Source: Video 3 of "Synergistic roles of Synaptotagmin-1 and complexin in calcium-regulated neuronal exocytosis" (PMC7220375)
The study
The authors rebuild vesicle fusion from purified proteins, without cells. Small lipid vesicles are added to an artificial membrane spanning holes in a silicon chip, and single vesicles are followed to test what Synaptotagmin-1 (Syt1) and complexin (Cpx) do to SNARE-driven fusion.

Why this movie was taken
It is one of a set comparing vesicles with or without Syt1 and Cpx. Here the vesicles carry the SNARE protein VAMP2 (about 74 outward-facing copies) and wild-type Syt1 (about 25); the bilayer carries the partner t-SNAREs (Syntaxin1 and SNAP-25), and 2 µM Cpx is in solution. This is the condition before calcium is added. Red is ATTO647N-labelled lipid in the vesicle membrane; in this assay, fusion is read as a burst and then rapid loss of signal as the dye spreads into the bilayer. The white circle marks one hole, with a 5 µm suspended bilayer. Confocal microscopy, 7 frames per second (about 150 ms per frame), 37°C. No clock is printed, and the file appears to contain repeated frames.

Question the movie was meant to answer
How does a Syt1-carrying vesicle behave at the t-SNARE bilayer over time when Cpx is present?

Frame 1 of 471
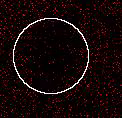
The system is a stripped-down synapse: a free-standing bilayer carrying Syntaxin1 and SNAP-25 stands in for the presynaptic plasma membrane, and small vesicles carrying VAMP2 and Syt1 stand in for synaptic vesicles. When a vesicle arrives, VAMP2 can zipper with the t-SNAREs from the membrane-distal end toward the membranes, and that assembly supplies the force for fusion. In other work, Syt1 helps vesicles attach by binding t-SNAREs and acidic lipids and, before calcium arrives, can restrain fusion, while complexin binds partly assembled SNAREs and can hinder their final zippering. With both present and no calcium, the experiment asks whether an arriving vesicle fuses on its own or stays docked and unfused, and whether it keeps drifting in the fluid bilayer or becomes fixed in place.

No vesicle appears to have docked yet. The suspended bilayer is nearly empty of ATTO647N lipid, with only faint single-pixel speckle and no compact, bright spot of the kind a labelled vesicle should give. Nor is there a spreading cloud of dye that would mark a recent fusion. The denser speckle beyond the hole is probably background, so it cannot be counted as bound vesicles. The t-SNARE membrane is therefore waiting for its first encounter.

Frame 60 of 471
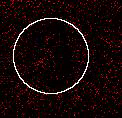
A vesicle has reached the t-SNARE bilayer, moved for a moment, and may already be settling. After a faint haze, bright ATTO647N signal appears about 1.4 s into the recording, stretched over roughly 1 µm as if the vesicle moved while it was being scanned. In the next image, about 0.15 s later, a compact spot lies 0.8 to 0.9 µm away, toward the rim. In the image after that it is back within about 0.2 µm of the inner end of the first streak, and it stays near there, dimmer and broader, up to the current frame.

If all this is one vesicle, it was mobile for only about 0.3 s. It could have been drifting just above the membrane, or held by a few Syt1-lipid or VAMP2-t-SNARE contacts that slide with the fluid bilayer, before more bonds formed. Two vesicles, one of which left, remain possible, because the first signal has two bright parts.

Fusion is the main alternative for the dimming, since released dye would also spread and fade. The patch stays local rather than filling the bilayer, so this is more likely a docked vesicle slightly out of focus. A vesicle that regains a compact, bright spot would argue against fusion.

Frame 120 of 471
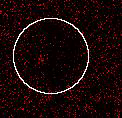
The vesicle now appears docked and unfused: it has stopped wandering and is held at one place on the t-SNARE bilayer. Its ATTO647N signal regains a compact spot early in the interval and stays within about 0.2 µm of the site it had reached before whenever it is clear enough to place. That weakens the earlier fusion alternative, because released dye would keep spreading through the fluid bilayer rather than re-form a spot.

A single sliding contact should let a vesicle roam, so this one is probably gripped by several Syt1-lipid, Syt1-t-SNARE or partly zippered VAMP2-t-SNARE contacts. Arrested zippering, with complexin on the half-assembled SNAREs and Syt1 holding back the rest, would explain attachment without fusion, but this movie alone cannot separate their roles.

The spot almost disappears for about 0.7 s midway and partly recovers at the same place. The background outside the hole falls and recovers at the same time, so a focus or detection change explains this better than lipid release, and recovery rules out simple bleaching. A brief lift of the vesicle from the membrane cannot be fully excluded.

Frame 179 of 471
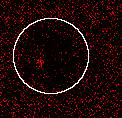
The vesicle stays docked and unfused, so the arrest is more than a momentary pause. Its ATTO647N spot stays within about 0.1 µm of one site, with no net drift, and no burst or dye cloud appears.

This stillness is informative because the suspended bilayer has no solid support beneath it. In similar t-SNARE bilayers over holes, lipids diffuse at about 2 µm²/s, and vesicles carrying only v-SNAREs wander over the surface until they fuse [PMC6349546]. The interval is only about 2 s, because each image is repeated several times in the file, but such diffusion would still carry a freely sliding vesicle micrometres in that time. The vesicle is therefore probably coupled to a large, slow assembly, perhaps many Syt1-lipid and SNARE contacts or clustered Syt1, rather than one sliding tether. Complexin may help keep partly zippered SNAREs from finishing, but the movie cannot show that.

The spot is now brighter than when it first settled, so the earlier dimming was not bleaching. The background has risen with it, so the gain is probably focus or detection rather than more lipid. The vesicle has kept its labelled lipid.

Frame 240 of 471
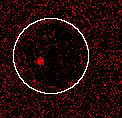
The vesicle remains docked and unfused, held at the same site on the t-SNARE bilayer. Its ATTO647N spot stays within about 0.1 µm of that position, flickers in brightness, and ends compact and bright, with no burst or spreading cloud.

The sustained signal also argues against hemifusion, in which only the facing leaflets merge: outer-leaflet dye would drain into the bilayer and leave a lasting drop. No such step down occurs. The slow brightening is matched by the background, so it is probably focus or detection, and a small leak could still hide in the flicker.

With about 74 VAMP2 copies facing outward, the vesicle has ample SNAREs to drive fusion, so the block is probably acting on every complex at the contact. In related work with the same components, Syt1 is thought to clamp a small set of SNARE complexes while complexin is needed for the larger remainder [PMC9020821], which would suit so many VAMP2 copies. Too few engaged SNAREs could also explain the arrest, and calcium-triggered fusion would be the test. No second vesicle has clearly docked.

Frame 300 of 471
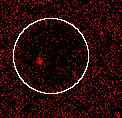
The docked vesicle is still unfused, while a second vesicle makes a fleeting visit. Midway through the interval a compact ATTO647N spot nearly as bright as the docked one appears in a single image, about 1.9 µm from it and about 1.1 µm inside the rim. By the next image, about 0.15 s later, it is gone without a clear dye cloud. It probably passed close to the bilayer, or touched it, without making lasting contacts; a very fast fusion cannot be excluded. The first vesicle does not react, and its spot stays within about 0.1 µm of its site. Its dimmer look in the current frame is within its earlier flicker.

The vesicle has now been held for about 8 s. In related assays, vesicles with SNAREs alone fuse with a half-time near 1 s [PMC6349546], and those with Syt1 but no complexin fuse about 5 s after docking, usually while still moving [PMC9020821]. Lasting this long is therefore only modest evidence for a clamp, but lasting this long without moving fits one better. Complexin blocking the last part of SNARE assembly while Syt1 stabilises the contact would explain both. One vesicle cannot give a fusion rate, and inactive SNAREs could look the same without calcium.

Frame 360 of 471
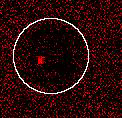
The vesicle remains docked and unfused. Its ATTO647N spot stays within about 0.1 µm of the same site and ends compact and bright, so the dim signal in the last note was not lasting lipid loss.

The final brightening needs care, because fusion in this assay begins with a burst. Here there is no dye spreading into the surrounding bilayer, and the spot has brightened this way before without fusing. Its square outline also suggests that compression exaggerates the change. Only rapid loss of signal next would make this a fusion.

The contacts therefore appear to resist both fusion and detachment: the vesicle neither merges nor visibly leaves and returns. Several bonds acting together would explain this, since one can break and re-form while others hold. In other studies, Syt1 can self-assemble into ring-like oligomers, and such a cluster could link many contacts and slow lateral movement. That remains a guess here, as oligomers cannot be resolved.

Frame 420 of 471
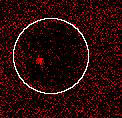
The docked vesicle is still arrested. Its ATTO647N spot stays within about 0.1 µm of its site and flickers without lasting loss or a dye cloud, so the brightening in the last note was not the start of fusion.

Another vesicle makes a brief visit and keeps moving. A compact spot, somewhat dimmer than the docked one, appears midway through the interval about 1.5 µm from it. In the next image, about 0.15 s later, a weaker spot lies about 1.1 µm farther on, near the opposite rim, and then it is gone. If both are one vesicle, it was visible for only about 0.3 s. It was probably passing through solution or sliding on too few contacts to stay. It vanished without a visible burst or dye cloud, so leaving is more likely than fusion, although a fast fusion near the rim cannot be fully excluded.

The contrast suggests that arrival alone does not secure docking: enough Syt1 or VAMP2 contacts must form before the vesicle drifts away. Its disappearance leaves the first vesicle undisturbed, as expected if that one is held by its own local contacts.

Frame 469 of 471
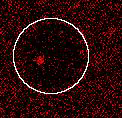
The vesicle is still docked and unfused as the recording ends. Its ATTO647N spot stays within about 0.1 µm of the same site at its usual brightness, and no dye spreads into the bilayer around it. No other vesicle clearly docks.

For this vesicle, the answer to the movie's question is a brief mobile approach, then capture and arrest for about 14 s, to the end of the recording. The study's companion recordings make the contrast: a vesicle with Syt1 but no complexin, and one with complexin but no Syt1, each kept moving, typically by 0.7 to 1 µm between images, and lost its spot in a fading cloud after about 2 to 3 s. So this combination behaves as a clamp should at a synapse, holding a vesicle at the membrane without spontaneous release, probably with SNAREs partly zippered so that calcium binding to Syt1 could trigger fusion quickly. This movie does not show that readiness; adding calcium to this vesicle would test it.

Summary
This cell-free synapse lets vesicle VAMP2 zipper with bilayer t-SNAREs to drive fusion; from other work, Syt1 aids docking, and Syt1 and complexin can both restrain fusion before calcium. Each image is repeated several times in the file: about 111 different images at 7 per second make roughly 16 s in all.

At the start the bilayer held no clear vesicle. At about 1.4 s a labelled vesicle arrived, probably moved by about 0.9 µm between images, and by about 1.8 s had reached the site it kept. It then stayed within about 0.2 µm of it until the end (frame 469, about 16 s), and within about 0.1 µm once its signal was strong. The signal faded at about 3 to 4 s, together with the background, and came back at the same place. It later brightened as the background rose and flickered, but never spread or disappeared for good. The vesicle therefore stayed docked for about 14 s without visible fusion. Several Syt1-lipid and partly zippered SNARE contacts probably held it, with complexin and Syt1 preventing completion. Other vesicles came and went without docking, once between frames 240 and 300 and once between frames 360 and 420.

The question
With complexin present and no calcium, this Syt1-carrying vesicle approached, probably moved for about 0.3 s, then became fixed and remained unfused to the end. The movie answers the question clearly for docking, immobility and the absence of full fusion in this one vesicle: frame 1 shows the empty bilayer, frame 120 the captured vesicle, and frames 240, 360 and 469 its persistence at the same site with its labelled lipid. It answers only partly for the early approach, since the first signals could come from two vesicles. Companion recordings without Syt1 or without complexin show vesicles that keep moving and lose their spot in a fading cloud within about 2 to 3 s, so the arrest probably needs both. In related work, over 95% of Syt1 vesicles were immobile after docking with complexin, against about 20% without it [PMC9020821], so this vesicle is typical. This movie does not show how the proteins hold it, or whether calcium would release it.

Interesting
1. The docked vesicle barely moves, although it sits well inside the suspended bilayer, about 1.7 µm from the rim. It may be coupled to a slow assembly, such as clustered Syt1 or many SNARE contacts. I am fairly sure of the immobility and unsure of its cause. In a related system with fewer VAMP2 copies and no complexin, a Syt1 mutation that destabilises its rings left most vesicles mobile [PMC6349546]; repeating that with complexin and about 74 VAMP2 would test it here.

2. The vesicle may pass from a mobile to a fixed state within about 0.3 s, suggesting docking in steps: weak contacts first, then more bonds. Confidence is low to moderate, because the early positions could be two vesicles. Faster tracking, with and without complexin, and with soluble VAMP2 domain blocking the t-SNAREs, would test it.

3. Two short visits, one of about 0.15 s and one of about 0.3 s that shifted by about 1.1 µm, were probably vesicles that failed to dock. Confidence that they were vesicles is moderate to high, because the first was nearly as bright as the docked one and the second only somewhat dimmer; confidence that they left rather than fused is moderate. Counting visits against captures, with a content dye to detect fusion and varied Syt1 number, would test whether Syt1 sets capture probability.

